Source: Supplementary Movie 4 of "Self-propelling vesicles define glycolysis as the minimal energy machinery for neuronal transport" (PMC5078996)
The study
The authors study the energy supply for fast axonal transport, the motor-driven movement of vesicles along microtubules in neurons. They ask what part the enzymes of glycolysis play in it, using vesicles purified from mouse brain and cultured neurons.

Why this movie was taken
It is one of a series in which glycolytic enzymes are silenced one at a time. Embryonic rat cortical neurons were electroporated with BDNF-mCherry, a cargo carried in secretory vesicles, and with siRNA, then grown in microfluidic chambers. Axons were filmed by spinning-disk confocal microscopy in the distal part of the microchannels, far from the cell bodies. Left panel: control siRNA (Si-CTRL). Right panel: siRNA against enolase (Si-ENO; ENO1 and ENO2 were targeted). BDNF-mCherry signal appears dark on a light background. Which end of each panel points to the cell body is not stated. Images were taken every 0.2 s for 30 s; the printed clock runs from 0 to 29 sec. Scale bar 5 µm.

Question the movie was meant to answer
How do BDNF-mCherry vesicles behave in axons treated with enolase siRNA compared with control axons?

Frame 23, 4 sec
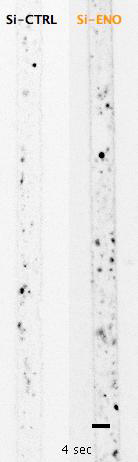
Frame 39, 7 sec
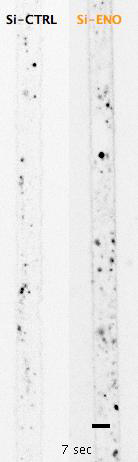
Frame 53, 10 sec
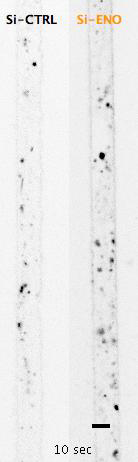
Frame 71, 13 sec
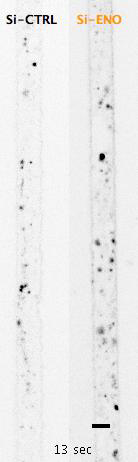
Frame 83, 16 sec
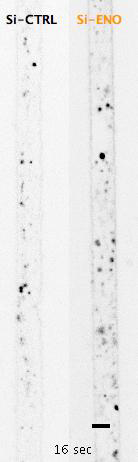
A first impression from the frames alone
Two vesicles follow the same oblique track about 15 s apart and both slow at the same place. Seen: a small vesicle (frames about 22-60) and later a much brighter one (frames about 77-150) pass through nearly the same successive positions, crossing the channel obliquely. The small one slows over a short stretch just past the parked bright vesicle around frames 26-35. The bright one almost halts in the same stretch around frames 90-98. Both then move on. Farther along they differ: the small one accelerates to several µm/s, while the bright one stays slow. Inference: the shared slow zone points to a local feature of the track (microtubule end or overlap, bound protein, axon crossing, narrow calibre, mitochondrion) rather than a cell-wide ATP shortage. The later divergence on the same track suggests a cargo-specific limit such as size, motor number or on-vesicle fuel. The pair makes a rare matched comparison of two cargoes on one route in one knockdown axon.

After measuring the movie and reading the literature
Two vesicles slow at nearly the same spot
In a nerve fibre depleted of enolase, a faint vesicle and, about 13 seconds later, a bright one follow almost the same curved route and both slow within about a quarter of a micrometre of each other; with only two passages, a local obstacle and plain coincidence are about equally good explanations.

BDNF vesicles in axons move along microtubules in runs and pauses. The first reader saw two vesicles in the enolase-silenced panel follow one oblique route and slow at one place. The tests needed to give this a cause (many passages, labelled microtubules or mitochondria, the same site in a control axon) cannot be run on this movie, and the tests I could run do not exclude chance.

What is seen is real. Two of two vesicles crossing the spot slow there; a search of all 150 frames found no third passage, and a faint spot late in the movie proved to be parked. The routes differ by 0.12 µm on average, and by 0.15-0.28 µm up to the slow spot. The small vesicle drops from 1.4 to 0.4 µm/s and recovers to 2 µm/s; the bright one drops from 1.7 to 0.15 µm/s and recovers to about 1 µm/s. Their minima lie 0.24 µm and about 13 s apart. Neither drift nor defocus explains this.

What it means is open. A random position on the shared path would fall as close to a deep minimum of the bright vesicle with probability 0.15, and to any of its minima with 0.30. The bend is not the cause by this evidence: turning and speed are unrelated in both vesicles, and the bright one takes the bend quickly and halts just past it. Other slow places are not shared: the bright vesicle nearly stops at y 130-136, where the small one runs on, and farther along one vesicle stalls 6-7 s where another had passed. A local feature such as a microtubule end or switch remains about as likely as coincidence. It would not argue against reduced ATP, since both can act.

The claim that the later divergence reveals a cargo-specific limit is not supported. Probably the same small vesicle changes from about 3 µm/s to a long stall within about 5 s, so its speed is not a fixed property; the link past the large body is probable, not certain.

Five other movies gave no general sign of shared slow positions, but the search was too weak to find even the visible pair.

The source figures and supplements for this experiment (Fig. 4, Supplementary Fig. 3, with Fig. 2 for the chamber) give velocity averages, kymographs and blots, with no position analysis. Repeated pausing at fixed positions is known in worm axons, from many vesicles per site (PMC7873188). What is left as new is one two-vesicle example in a different cargo and cell.

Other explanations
1. Coincidence of two independent pauses, about 40%. For: P=0.15-0.30, shift-rank 0.15, frequent unshared pauses. Against: closeness of the minima. 
2. Stalled cargo near the track, about 10%. For: a faint parked punctum at (100,108-111) lies on the route, about 1.3-2 µm before the slow spot; such cargo can cause pauses (PMC7873188). Against: the bright vesicle passes that place at 1.4-1.9 µm/s and slows only afterwards. 
3. Projection of a path tilting in depth, about 5%. For: bright is defocused before y 108. Against: steady width and peak in the stop. 
4. Curvature itself: counted inside the best reading but came out against it. 
5. Less ATP cell-wide exaggerating obstacles: untested; a local slow spot neither shows nor excludes it.

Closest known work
Nearest: PMC7873188 (opened), Gramlich 2021: in C. elegans axons synaptic vesicle precursors pause repeatedly at fixed positions assigned to microtubule ends; about 1 in 4 pauses and the rest traverse; stalled cargo can confound. Same: successive cargoes pausing at one position while other cargo passes such sites. Differs: organism and cargo; they required at least 10 traversing and 5 pausing vesicles per site, against two here. Left as new: one two-vesicle example with BDNF cargo in an enolase-silenced rat axon. 
PMC10662051 (opened): purified dynein/kinesin-3 vesicles run and pause without regulators, supporting the stochastic rival. 
PMC12937800 (abstract opening only): pauses as active motor-driven states. 
PMC5078996 (source, opened): velocity averages only.

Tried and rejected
Drift, spliced frames, defocus as causes. Bend as the cause: no turning-speed relation. A possible third passage in frames 133-142: a parked punctum, not a crossing. A second shared slow site for the two lower vesicles: rejected (correlation 0.02). Automated pair search: no general signal but insensitive; its first run crashed on a coding error. My earlier statement that both slow at the sharpest turn is withdrawn.

